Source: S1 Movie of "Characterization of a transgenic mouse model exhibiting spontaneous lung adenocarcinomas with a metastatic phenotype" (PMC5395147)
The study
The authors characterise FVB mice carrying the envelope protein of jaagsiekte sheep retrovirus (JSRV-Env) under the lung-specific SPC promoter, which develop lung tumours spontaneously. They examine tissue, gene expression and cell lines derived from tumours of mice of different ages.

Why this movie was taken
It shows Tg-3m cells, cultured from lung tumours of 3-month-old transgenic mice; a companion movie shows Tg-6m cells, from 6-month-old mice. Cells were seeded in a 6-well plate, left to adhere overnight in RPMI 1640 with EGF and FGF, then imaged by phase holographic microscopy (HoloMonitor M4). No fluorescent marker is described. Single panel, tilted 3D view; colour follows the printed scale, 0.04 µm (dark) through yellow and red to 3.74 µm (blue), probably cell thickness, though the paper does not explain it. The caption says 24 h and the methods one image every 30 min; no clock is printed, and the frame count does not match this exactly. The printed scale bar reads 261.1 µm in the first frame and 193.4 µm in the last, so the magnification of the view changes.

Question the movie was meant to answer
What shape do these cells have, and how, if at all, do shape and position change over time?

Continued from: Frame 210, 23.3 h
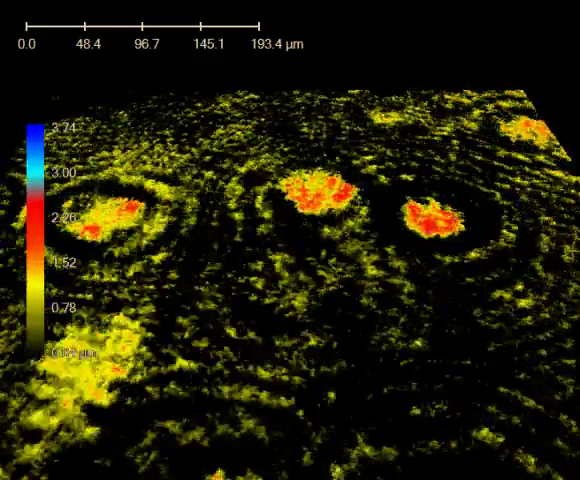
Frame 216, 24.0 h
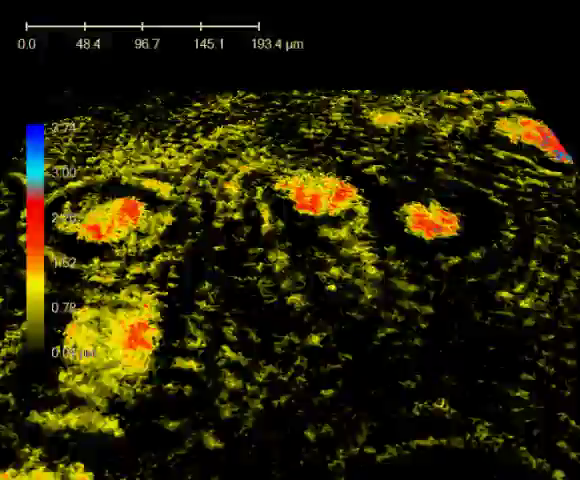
The stretched cell ends its outward run and pulls back. In the interval's only visible step, late on, its thin outer and viewer-facing extensions shrink or fade, its centre returns very roughly 30 µm, mostly away from the viewer, and a patch near 2 µm forms at its inner edge. Weak adhesions at the front probably yielded to actomyosin tension, though the coarser final image makes its faint margins uncertain; a low strip left toward the viewer could be a retraction remnant or background.

The isolated cell thickens toward 2 µm on its side facing the field's centre without losing footprint, so contraction is not shown and mass or phase baseline may simply have shifted. The crawling cell and former partner hold position, ruling out drift of the view. The far cell rises to 2–2.5 µm, with spots above 3 µm at the field edge; contraction, an arriving neighbour or an edge phase error could each explain this. Another body, near 1–1.5 µm, shows at the nearest edge of the view, probably a cell moving in.

Over the day, these cells stay mostly rounded, flat and separate, moving in short, independent bouts without clear division.

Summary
These tumour-derived cells balance actin-driven spreading, integrin grip and actomyosin contraction, so each stays put, reshapes or crawls largely on its own. That machinery is inferred, because only phase thickness is imaged. At 0.0 h the clearest cells are rounded, mostly separate and flat, roughly 60 µm across but only about 1–2.5 µm thick by the scale. Two neighbours are joined by a bridge from 1.2 h and part soon after 3.9 h. One then crawls about 50 µm away by 7.9 h, pauses near 11–13 h, steps away from the viewer, returns from about 18 h and is still creeping at 22.7 h. Its two-body appearance at 14.0–14.6 h was probably a stretched cell with a slow rear: the leading body regains the full phase volume by 16.6 h. Its former partner keeps its place until a single jump at 22.7 h; its lasting loss of thickness at 8.6 h was a phase correction or lost material. A broad, thin cell makes the longest journey, passing the isolated cell at about 11 h and continuing toward the viewer until it pulls back at 24.0 h. The isolated cell shifts 25–30 µm at 1.2 h, then stays put.

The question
The movie answers this partly. Most cells are rounded to oval, without long protrusions (0.0, 5.9 and 20.0 h); one is broader, thinner and irregular (13.3, 20.0 and 24.0 h). Outlines change, yet no cell becomes lastingly elongated. Many thickness changes are shared by neighbours and are probably baseline shifts, not contraction. Position varies by cell: with the tilt allowed for, the thin cell ends very roughly 300 µm from its 5.9 h position by 23.3 h, and the crawling cell covers over 200 µm from 3.9 h but ends about 125 µm away. The isolated cell moves only about 15 µm after 1.2 h and fixed background stays still, which rules out drift of the view. In the Tg-6m movie, cells are more crowded, often more elongated and later gather into a thick cluster, though its thickness scale starts higher. Few cells, noise and an estimated tilt limit precision. The file holds 37 separate images; at the stated 30 min each they would span 18 h, as 48 images in the Tg-6m movie span 24 h, so these hours may run a third too long.

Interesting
1. Flatness may go with motility. The thinnest clear cell, near 1 µm, wanders farthest, whereas some thicker cells sit still. Adhesion or cell state may differ, but the thicker crawling cell and the thin, still isolated cell are exceptions, so confidence is low. In other work Env-transformed lung lines migrated less than their parents [PMC2922082], so vigorous crawling here is worth testing. Tracking many cells while imaging paxillin and actin, with Sprouty2 knocked down, would do this.

2. Contact may be weak and repulsive. The pair separates, then one cell crawls away (4.6–7.9 h), and the thin cell passes its neighbour without a lasting junction (10.6–11.9 h). Contact inhibition of locomotion or poor cadherin junctions could explain this. Separation is fairly certain; the cause is not, from so few cases. Scoring many collisions, with E-cadherin staining and Eph receptor blockade, would help.

3. No division is convincing, despite EGF and FGF. Slow cycling, sparse seeding or recovery after plating could explain this; tumour cells from JSRV-infected sheep lungs also failed to respond to EGF [PMC3185594]. A handful of cells cannot establish a rate, so confidence is low. EdU labelling and a FUCCI reporter across seeding densities would measure cycling, and a histone reporter would settle events like that at 14.0 h.

